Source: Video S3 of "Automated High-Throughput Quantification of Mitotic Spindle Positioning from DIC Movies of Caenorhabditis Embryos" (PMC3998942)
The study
The authors wrote an ImageJ macro that follows the two centrosomes (spindle poles) in label-free DIC movies of one-cell nematode embryos, and compare it with tracking by hand in embryos of different species, genotypes and RNAi treatments.

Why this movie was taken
It is a raw input movie, without tracking overlay, of a C. elegans N2 embryo treated by RNAi (feeding) against klp-7, also called mcak. Single panel, DIC, 100x objective, no fluorescent marker. The cytoplasm is filled with refringent yolk granules and looks grainy; structures without granules (nuclei, mitotic spindle, centrosomes) look smooth. Anterior is to the left. The printed clock runs from 0 to 345 sec. The methods give one image every 0.5 s. No scale bar; the stated acquisition resolution is 0.129 µm/pixel. Methods give 23°C unless otherwise stated.

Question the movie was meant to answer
Where are the two spindle poles over time, along and across the long axis of the cell, in an embryo treated by klp-7 RNAi?

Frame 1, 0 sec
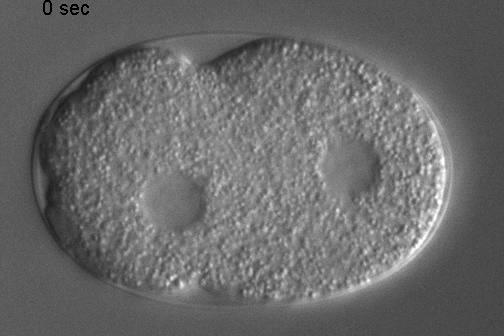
This is a one-cell C. elegans embryo during pronuclear migration, polarised but not yet in mitosis. Two large, granule-free pronuclei are still well separated, their centres nearly half a cell length apart: the anterior one should be the oocyte's, the posterior one the sperm's. The actomyosin cortex is contracting, ruffling the anterior surface and drawing in a furrow somewhat anterior of the middle. Because granular cytoplasm is continuous between the two halves, I read this as the transient pseudocleavage furrow, not cytokinesis.

The sperm normally supplies the centrosomes, whose microtubules and dynein bring the pronuclei together. The pronuclear-centrosome complex then centres and rotates, and a spindle assembles. Cortical force generators (GPR-1/2, LIN-5, dynein) pull harder on the posterior aster, displacing and rocking the spindle so that division is unequal. The smooth material flaring from the edges of the sperm pronucleus may include centrosomes, but I cannot resolve two poles yet.

KLP-7/MCAK is a kinesin-13 that depolymerises microtubules at centrosomes and kinetochores. In other work, its depletion leaves about twice as many astral microtubules, fewer midzone microtubules, and an abrupt anaphase with fast pole separation (PMC4500558). The movie tests how its depletion affects pole position; nothing in this frame is clearly abnormal.

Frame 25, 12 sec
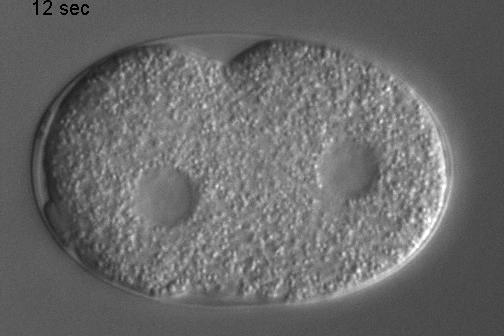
The cortex is reorganising faster than the pronuclei are approaching each other. Over these 12 s the pseudocleavage furrow shifts steadily toward the posterior on one side, by about 7% of egg length, at nearly constant depth. The opposite indentation spreads into a shallow, broad flattening, and most of the anterior ruffles smooth out. The cytoplasm remains continuous, which still fits pseudocleavage. Probably local actomyosin tension is being redistributed, relaxing anterior to the furrow while contracting behind it, rather than a ring tightening.

The oocyte pronucleus drifts slightly anteriorly while the sperm pronucleus barely moves, so the gap between them widens a little. My guess is that cytoplasm displaced by the changing cortex carries the oocyte pronucleus, and that sperm-aster microtubules have not yet captured it for the fast, dynein-driven approach. Such a short drift does not show a migration defect from klp-7 depletion. Both pronuclei remain intact and smooth, and the two poles still cannot be resolved.

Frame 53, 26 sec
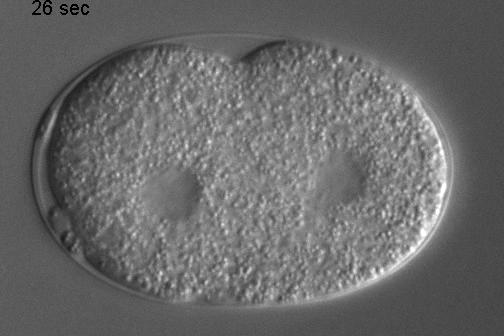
The two pronuclei have begun to approach each other while the cortex relaxes. Both stay almost still until about 19 s, then the oocyte pronucleus drifts posteriorly and the sperm pronucleus moves anteriorly and toward the side opposite the furrow, so their centres come closer by about 4% of egg length. The oocyte pronucleus has thus reversed its earlier drift, probably because sperm-aster microtubules are starting to capture it for dynein-driven transport, although cytoplasmic flow could still contribute.

A granule-free extension has grown from the anterior side of the sperm pronucleus, away from the furrow, and a fainter clear patch lies on the furrow side. These are plausible sites for the two asters, where microtubules exclude yolk granules, but neither pole is resolved. Both pronuclear outlines soften, which a focus change could explain, so I do not read it as envelope breakdown.

The furrow is now shallower and the opposite flattening has largely filled out, supporting a regressing pseudocleavage. Nothing here can be attributed to klp-7 depletion.

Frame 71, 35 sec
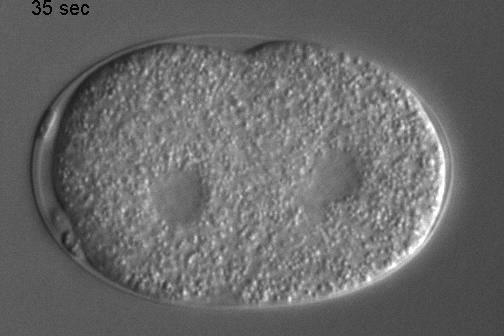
The pseudocleavage furrow keeps relaxing while the pronuclei continue their slow approach. The furrow loses roughly half its remaining depth, its tip retreating outward and slightly posteriorly. Meanwhile the anterior end of the cell pulls back from the eggshell by about 1–2% of egg length. Cytoplasm is probably refilling the furrow region as anterior cortical tension redistributes.

The oocyte pronucleus moves posteriorly by about 2% of egg length, mostly late in the interval, while the sperm pronucleus shifts anteriorly by less, so the gap narrows again. Because the anterior cortex moves the same way by a similar distance, bulk flow could account for much of the oocyte pronucleus's movement; this weakens my case for microtubule capture and dynein pulling, without excluding it.

Both pronuclei are better defined again, so the earlier softening was not envelope breakdown. The clear extension beside the sperm pronucleus, anterior and away from the furrow, persists, strengthening it as a candidate aster site, but neither pole is resolved.

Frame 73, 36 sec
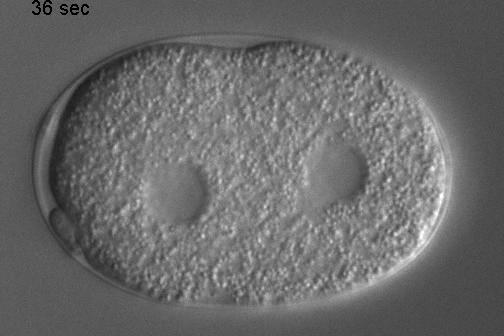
Little can have changed biologically in about a second. The whole granule pattern is replaced and both pronuclei sharpen at once, so the focal plane has shifted, and the furrow's sudden shallowness cannot be read as fast relaxation. Both pronuclei are intact and rounded, still well apart, so the embryo remains in pronuclear migration.

This plane shows the sperm pronucleus better: its posterior edge is crisp, while granule-free cytoplasm extends from its anterior side both toward the furrow and away from it. Two asters on the side facing the oocyte pronucleus would probably produce this by excluding yolk granules, which strengthens both candidate sites, although neither pole is resolved. A rounded body between the anterior cortex and eggshell is probably a polar body, consistent with the anterior pronucleus being maternal.

The anterior cortex now lies closer to the eggshell, so the small retreat I reported at 35 s may have been partly focal, weakening my bulk-flow argument.

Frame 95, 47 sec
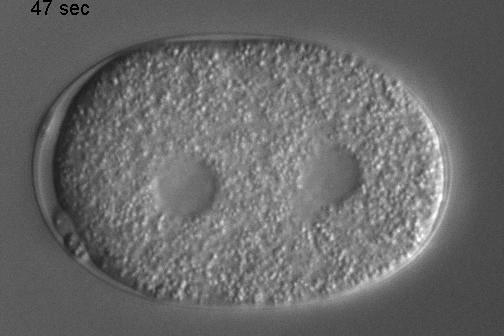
The pseudocleavage furrow completes its regression, and the oocyte pronucleus then starts to migrate faster. The indentation broadens and largely fills out by about 42 s without separating the cytoplasm, supporting pseudocleavage rather than cytokinesis; cortical tension there is probably falling.

The oocyte pronucleus makes little net progress along the long axis until about 44 s, then accelerates posteriorly, covering about 2% of egg length by 47 s. The sperm pronucleus moves anteriorly more slowly. Their separation falls by about 3%, and their sideways offset roughly halves. The oocyte pronucleus speeds up after the furrow has flattened and outpaces the small anterior cortical retreat, so furrow-driven flow is now a weaker explanation. Capture by sperm-aster microtubules and dynein transport become more likely, as in wild-type migration.

Clear zones persist on both flanks of the sperm pronucleus's anterior side, consistent with two separated asters across the long axis, though neither pole is resolved. Nothing points to a klp-7 effect.

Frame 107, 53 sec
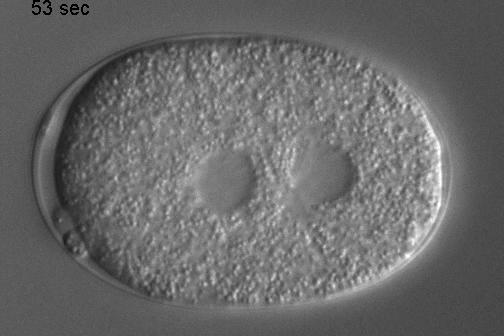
The oocyte pronucleus is now in its fast migration. It moves posteriorly by about 10% of egg length in 6 s, at a fairly even 0.8–0.9 µm/s, while the sperm pronucleus advances only about 2% anteriorly. The granule-filled gap between their facing edges falls by more than half, but they have not yet met.

The anterior cortex stays almost still, so furrow-driven flow cannot explain this run. Between about 48 and 51 s the leading edge of the oocyte pronucleus is drawn into a blunt point toward the sperm pronucleus, then rounds up again. This suggests a local pull, probably from dynein on the nuclear envelope walking toward the centrosomes along sperm-aster microtubules, as in wild type.

By 53 s, granules between the pronuclei form streaks, and others radiate from the clear zone on the former-furrow flank of the sperm pronucleus. Both fit microtubule arrays, strengthening that flank as an aster site, though neither centrosome is resolved. The oocyte pronucleus of the study's wild-type embryo runs at about 0.7 µm/s, so one comparison gives no reason to assign this speed to klp-7 depletion.

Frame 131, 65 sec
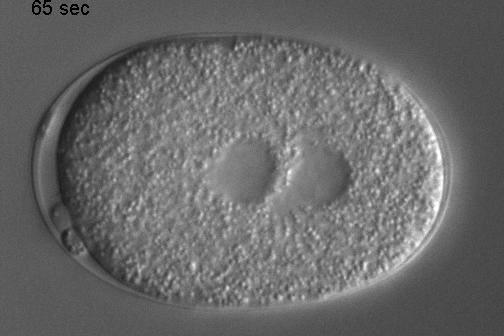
The oocyte pronucleus finishes its fast run and slows as it arrives beside the sperm pronucleus. It moves posteriorly by about 5% of egg length, roughly half of that by 55 s and nearly all by 59 s, then stays almost in place. The sperm pronucleus shifts only about 1% anteriorly. A thin seam of yolk granules still separates them, so they are closely apposed but not yet in full contact.

Dynein on the oocyte pronucleus has probably carried it close to the centrosomes, where little microtubule track remains; granules trapped in the seam may also resist the final closure.

Granule-free cytoplasm persists at both ends of the seam. The zone on the flank away from the former furrow, toward the polar-body side, is now the clearer one: it reaches as a smooth wedge toward the oocyte pronucleus, with faint granule streaks running outward from it. The former-furrow zone is smaller and grainier. This supports one aster on each flank of the junction, across the long axis, although neither centrosome is resolved. Both pronuclei remain distinct, with no sign of envelope breakdown. Slowing on arrival is expected in wild type and does not indicate a klp-7 effect.

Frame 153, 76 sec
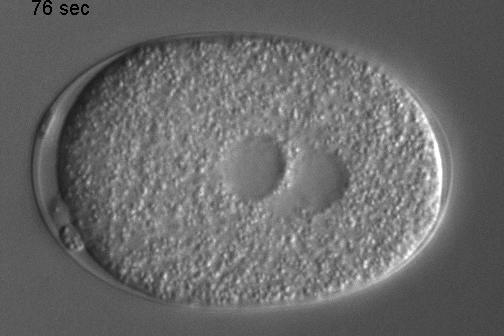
The two pronuclei are settling against each other, closing the last gap slowly rather than in another fast run. The oocyte pronucleus barely moves until about 68 s, then creeps posteriorly by roughly 2–3% of egg length. The sperm pronucleus shifts anteriorly by less than 1%. The seam between them narrows to a thin line with a few trapped yolk granules. Dynein on the oocyte pronucleus is probably still pulling it toward the nearby centrosomes, while these granules are squeezed out.

The sperm pronucleus also ends up slightly closer to the polar-body side, so the line through the two pronuclei tilts. This could be the start of rotation, but the tilt is small and the pronuclei are still being pressed together, so I would not call it yet. The radial granule streaks weaken, which a slight change of focus could also produce.

Granule-free cytoplasm persists beside the seam on the polar-body side, still a good aster candidate. Both pronuclei remain distinct, and neither centrosome is resolved.

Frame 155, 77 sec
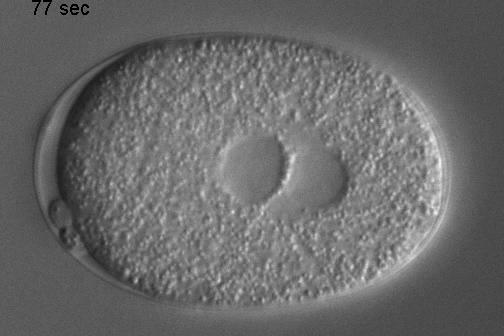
Little can have changed biologically in about a second. Granules are replaced throughout the cell, and both polar bodies and the posterior cortical edge change contrast along with them. This is a focal shift, not cytoplasmic flow or cortical contraction.

The new plane shows the pronuclear pair better. Both pronuclei are intact, and yolk granules still line the thin seam, so their envelopes are closely apposed but not clearly in full contact. Granule-free cytoplasm now flanks the sperm pronucleus at both ends of the seam, toward the polar-body side and away from it. Two asters excluding granules would explain this arrangement, with the poles probably lying across the long axis before rotation, though neither centrosome is resolved.

The line through the two pronuclei is still tilted, perhaps slightly less than at 76 s. The tilt therefore depends partly on the plane, and gives weaker support for rotation having begun.

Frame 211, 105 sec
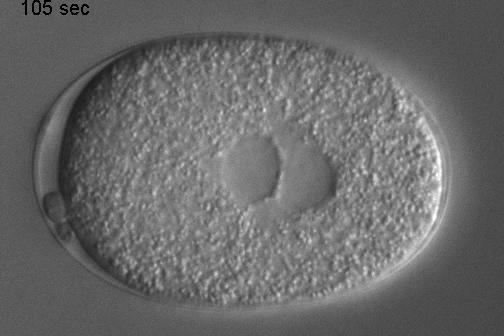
The two pronuclei now press together, and the pair probably begins to move toward the cell centre. The sperm pronucleus creeps anteriorly throughout, its posterior edge advancing by about 3% of egg length over 28 s. The oocyte pronucleus stays nearly in place, but its facing side flattens and retreats by about 1%. The granule-lined seam thins to a fine, nearly granule-free line by about 91 s, so the envelopes are now in close contact over a broad face. Dynein pulling both envelopes toward the shared centrosomes would explain this closure. The net anterior creep fits early centration, although closing the seam accounts for part of it.

Granule-free zones remain at both ends of the seam, with granule streaks radiating from the polar-body-side zone around 82–86 s. This strengthens the case for two opposed asters across the long axis. The line joining them does not clearly turn, so rotation has not visibly begun. Neither centrosome is resolved, and both pronuclei remain distinct.

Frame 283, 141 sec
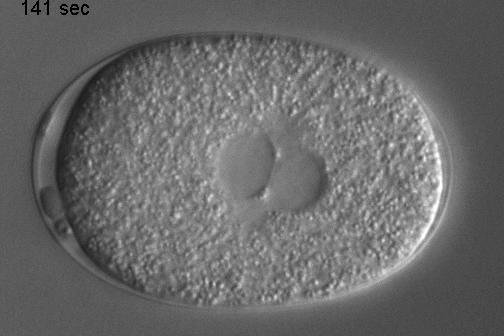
The two pronuclei now travel as one unit toward the cell centre, and their complex probably begins to rotate. Both move anteriorly by about 2% of egg length, slowly and without a burst, and this time seam closure cannot account for the motion. Pulling by dynein along the aster microtubules, anchored in the cytoplasm or at the cortex, is the likely motor for centration.

The seam is nearly free of granules along its middle, and the remaining yolk is squeezed to its two ends, so contact is broad. The granule-free zone on the polar-body side shifts anteriorly, mainly after about 117 s, while the opposite zone holds its position along the axis. The line between them tilts by roughly 5–10°, as does the line through the pronuclei, supporting early rotation.

Granule streaks fan from the zone away from the polar body, clearly by 135–141 s, strengthening it as an aster. The centrosomes themselves remain unresolved, both pronuclei stay intact, and no klp-7 effect can be inferred.

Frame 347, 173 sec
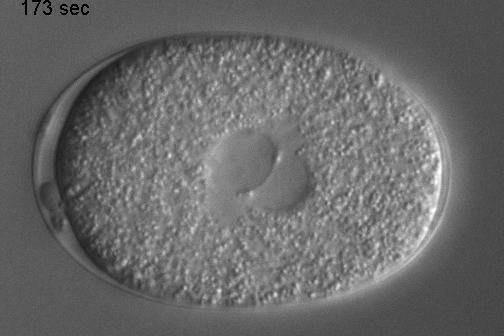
The pronuclear-centrosome complex is now clearly rotating while it centres. The line joining the two granule-free zones, and the seam between the pronuclei, turn by about 15–20°, mostly after 152 s and gradually, so a small focal shift at 154 s does not explain it. The polar-body-side zone swings anteriorly, while the opposite zone holds or shifts slightly posteriorly, so the first aster will probably become the anterior pole and the other the posterior pole. The axis still lies well short of the long axis, at roughly 55°.

Both pronuclei meanwhile move anteriorly together by about 3% of egg length, leaving the complex only a few percent posterior to the cell centre. Dynein pulling unequally on the two asters' microtubules would turn the pair as well as translate it; the still anterior cortex argues against bulk flow.

The oocyte pronucleus loses a sharp border where it meets the polar-body-side zone. This could be focus or early envelope change, but the seam stays crisp, so I do not call breakdown. The centrosomes remain unresolved, and rotation with centration is also expected in wild type.

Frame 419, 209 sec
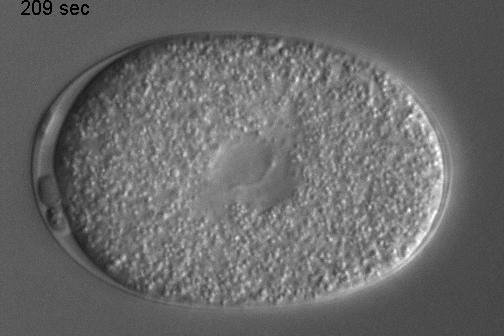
The embryo is probably entering mitosis, with the pronuclear envelopes beginning to break down at the cell centre. Both pronuclei stay well outlined until about 197 s. By 203 s the oocyte pronucleus loses its roundness and is drawn toward the polar-body-side aster. By 209 s both look smaller and blend into the aster zones; yolk granules press in on the polar-body side of the sperm pronucleus, whose posterior edge stays smooth. Microtubule pulling on a weakening envelope and loss of nuclear contents would explain this. Focus could soften the borders, but not easily the change in shape while neighbouring granules stay distinct. Part of the seam persists, so breakdown is incomplete; in wild type, envelopes open first near the centrosomes (PMC8956289).

The sperm pronucleus's posterior edge moves anteriorly by 3–4% of egg length while the oocyte pronucleus barely moves, so this is mostly shrinkage and compaction rather than centration. Rotation continues at a similar pace, by roughly 15°, leaving the aster axis still oblique, about 40° from the long axis. No formed spindle or klp-7 effect is visible.

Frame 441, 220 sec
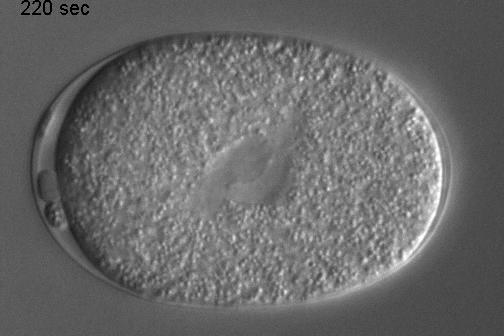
The nuclear region is being remodelled into a spindle-shaped domain between the two asters, consistent with continuing envelope breakdown and early spindle assembly. The oocyte pronucleus lengthens toward the polar-body-side aster, its anterior border straightening and slanting along the aster axis, mostly from about 214 s. Both pronuclei now taper into the granule-free aster zones without a clear border, while the seam between them stays visible as a curved line. This fits envelopes opening first near the centrosomes, as in wild type, where membrane between the pronuclei persists longer (PMC8956289). Microtubules pulling on the weakened envelopes probably stretch the complex.

The sperm pronucleus keeps a smooth, rounded edge away from the seam. That need not mean its envelope is the more intact one: in other work the sperm pronucleus becomes permeable first (PMC8956289), which DIC cannot report.

The aster axis stays oblique, near 35–40°, having turned only a few degrees. The centrosomes themselves are not resolved, and I cannot assign a klp-7 effect.

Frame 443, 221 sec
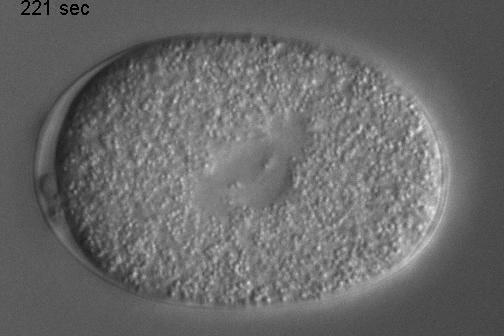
Little can have changed biologically in about a second. The yolk granule pattern is replaced across the whole cell, and the polar bodies and posterior cortex change with it, so this is another focal shift rather than cytoplasmic flow or cortical movement.

The new plane shows the nuclear region as one smooth domain. The seam between the pronuclei remains mainly as two short remnants, one toward each aster, with little visible boundary in the middle. The pronuclear envelopes may be opening to each other there, but a tilted or out-of-focus seam would look the same, so its loss cannot be timed to this second. The sperm pronucleus keeps a rounded posterior edge, so it is not yet visibly deformed on that side.

Granule-free cytoplasm still extends into both aster zones, with granule streaks radiating from the posterior one, as expected of astral microtubules. Their axis remains oblique, roughly 35–40° from the long axis; the small difference from 220 s is within focal uncertainty. The centrosomes are not resolved, and no klp-7 effect can be read.

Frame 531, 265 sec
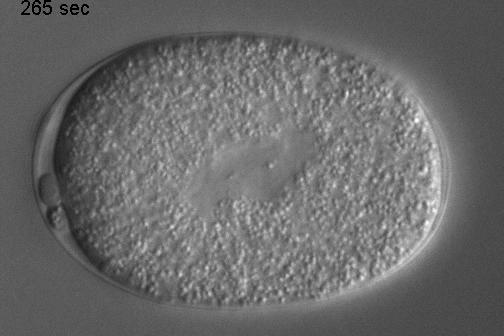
The embryo is assembling its first spindle as the axis between the asters resumes turning toward the long axis. From 228 to 236 s the sperm pronucleus loses its rounded posterior edge and becomes angular, while the nuclear region is drawn out toward both asters. By 250 s it is a narrower, continuous granule-free domain. This supports extensive envelope breakdown on both sides, with microtubules now reaching the chromosomes, although DIC does not show these directly.

A fine line joins the two seam remnants again from about 232 to 251 s and is lost by about 260 s. Membrane between the pronuclei therefore probably persists well into spindle assembly, as in other work (PMC8956289), and its faintness at 221 s was at least partly focal.

The aster axis goes from about 35–38° to 22°, steadily from about 229 s, with both asters closing on the midline. The seam line turns by a similar amount, so the whole complex rotates, probably under dynein pulling on astral microtubules.

The domain stays near the cell centre and the asters stay about 12 µm apart, so there is no sign of anaphase or posterior displacement. The late alignment alone does not show a klp-7 effect.

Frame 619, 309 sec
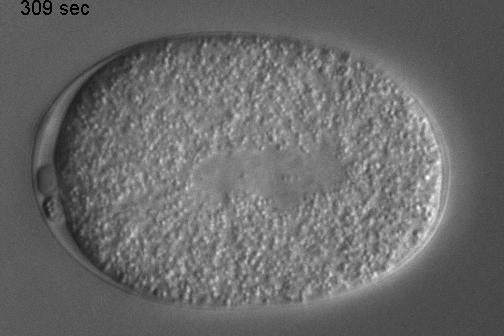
The embryo finishes aligning its spindle with the long axis and begins to move it toward the posterior. The axis between the asters turns from about 22° to within 5°, gradually at first, with a clear step after 302 s, as the anterior and posterior asters approach the midline from opposite sides. After about 287 s the posterior aster moves backward by roughly 5–7% of egg length while the anterior one follows it by about 3%, so the midpoint lies about 4% behind the cell centre. Stronger cortical pulling by GPR-1/2, LIN-5 and dynein on posterior astral microtubules would produce this, as in wild type.

The distance between the asters grows by only about 10%, to 13 µm, and a broad lobe persists beside its middle, so I would call this prometaphase or metaphase rather than anaphase. The anterior seam remnant fades, perhaps partly because of a focal shift at 296 s; the tiny pair of spots left in the middle is probably residual membrane or granules, not identifiable chromosomes. No repeated rocking or abrupt pole separation is visible, so an anaphase klp-7 effect cannot yet be judged.

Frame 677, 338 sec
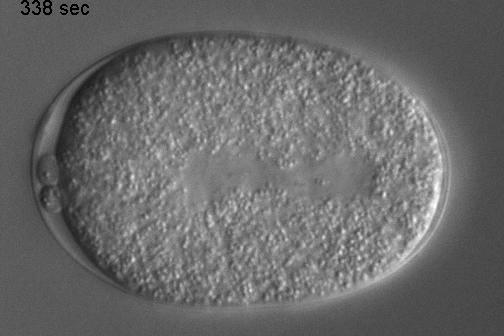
The embryo finishes shifting its spindle toward the posterior, then probably enters anaphase. Until about 322 s both asters move posteriorly by about 3% of egg length with almost no lengthening, as expected if cortical pulling is stronger on the posterior side. From about 323 s the posterior aster moves faster while the anterior one stalls, and from about 328 s the anterior aster reverses. The asters go from 13 to 20 µm apart by 338 s. The granule-free domain's lateral lobe disappears by 333 s and granules then invade a narrow waist, consistent with cohesion lost and the two halves pulled apart.

The axis tilts by nearly 10°, peaking near 328 s, then levels by 337 s. This could be the first rocking swing, but one swing does not establish oscillation.

From 328 to 338 s the asters separate at about 0.5 µm/s and are still accelerating. The study's wild-type embryo peaks at about 0.24 µm/s and keeps a broad granule-free midzone. The difference fits klp-7 depletion, which in other work gives excess astral microtubules, fewer midzone microtubules and abrupt anaphase (PMC4500558), though one embryo of each is thin evidence.

The small spots travel with the posterior half, so they are more likely membrane or granules than aligned chromosomes.

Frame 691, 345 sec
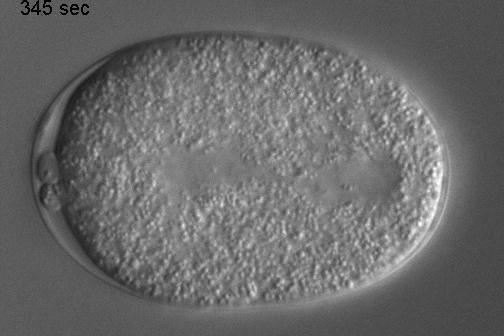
The spindle is pulled apart very fast, and its two halves have nearly lost visible connection. The asters go from 20 to about 24.5 µm apart in 7 s, averaging 0.6–0.7 µm/s; separation is fastest around 336–342 s and is already slowing by the last seconds. The anterior aster moves at least as fast as the posterior one, which is now close to its end of the cell. The wild-type embryo of the same study never exceeds about 0.24 µm/s. Yolk granules fill the waist from about 342 s, leaving at most a faint strand, whereas the wild-type midzone stays granule-free at the same pole distance, so the midzone has probably given way.

In other work, klp-7 loss leaves excess astral microtubules and too few midzone microtubules, and the spindle breaks; lowering cortical pulling by gpr-1/2 RNAi raises midzone microtubules again, so excess pulling is a likely cause (PMC4500558). This looks like that defect, though it is one embryo.

The small spots travel with the posterior half. The halves stay near the midline without sustained rocking, and no cytokinetic furrow appears before the movie ends.

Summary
This one-cell embryo brings its two pronuclei together, turns their centrosomes onto the long axis and builds a mitotic spindle that is then pulled apart abnormally fast. At 0 s the cortex is contracting; the pseudocleavage furrow regresses by about 47 s. The oocyte pronucleus then runs posteriorly (47–59 s), probably carried by dynein along sperm-aster microtubules, and presses against the sperm pronucleus by about 91–105 s. The pair moves toward the centre from about 105 s and clearly rotates after 152 s. Pronuclear outlines begin to fail around 203–209 s with the aster axis near 40°. Rotation pauses at 35–38° from about 212 s, resumes from about 229 s, and leaves less than 5° of tilt by 309 s.

From about 287 s the spindle shifts posteriorly, as expected if cortical dynein pulls harder on that side. Lengthening starts near 323 s, probably anaphase, and accelerates until granules separate the two halves by 345 s. In other work, klp-7 depletion gives excess astral microtubules, a weak midzone and abrupt anaphase (PMC4500558). No cytokinetic furrow forms before the end.

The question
The movie answers it for the later part. Asters mark the poles although the centrosomes are not resolved; from about 190 s the authors' own tracking of this same embryo (Video S4) gives positions that agree with the asters. Positions are percentages of cell length from the anterior.

- 105 s: judged from the clear zones, both poles lie near 53–58%, on opposite sides of the midline, each offset by about 15% of cell width.
- 220 s: anterior 39%, posterior 58%, offset by 8–10% of cell width on opposite sides, 12 µm apart.
- 309 s: 41% and 67%, both within about 2% of the midline, 13 µm apart.
- 345 s: 32% and 82%, midpoint near 57%, 24–25 µm apart.

Only one small tilt (under 10°, peak near 328 s) appears here. In Video S4, which runs on past this clip, the poles reach about 27 µm, then swing by roughly 10° to either side, and the cleavage furrow follows about 45–50 s after this movie ends. The study's wild-type embryo instead separates its poles at no more than 0.24 µm/s while rocking by up to 15°. Fast separation fits klp-7 depletion, but this is one embryo of each.

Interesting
1. The two spindle poles separate at up to about 0.7 µm/s, three times the wild-type peak, and the anterior pole moves at least as fast as the posterior. Granules fill the midzone by 344 s, while the wild-type midzone stays clear at the same pole distance. The midzone has probably given way, releasing both halves to cortical pulling. I am confident of the separation, less of whether excess pulling or a weak midzone comes first; gpr-1/2 RNAi raises midzone microtubules in klp-7 mutants (PMC4500558), which favours pulling. Cutting the midzone with a laser in both genotypes and comparing pole speeds would separate them.

2. The seam between the pronuclei is last seen as a line at about 251 s, some 70 s before lengthening starts; in the wild-type movie it lasts until roughly 35 s before. In other work, klp-7 RNAi makes the membranes between the pronuclei open early, often 40–120 s before anaphase (PMC8956289). DIC and changing focus make my timing weak. A membrane marker such as LEM-2 in many embryos would test it.

3. The polar bodies shift along the anterior margin toward its tip, by roughly 8% of egg length between 105 and 345 s, but hardly move in the wild-type movie. The cell surface may turn inside the eggshell, although focal changes and how the embryo lies make this uncertain. Three-dimensional imaging of polar bodies with a cortical myosin marker would test it.

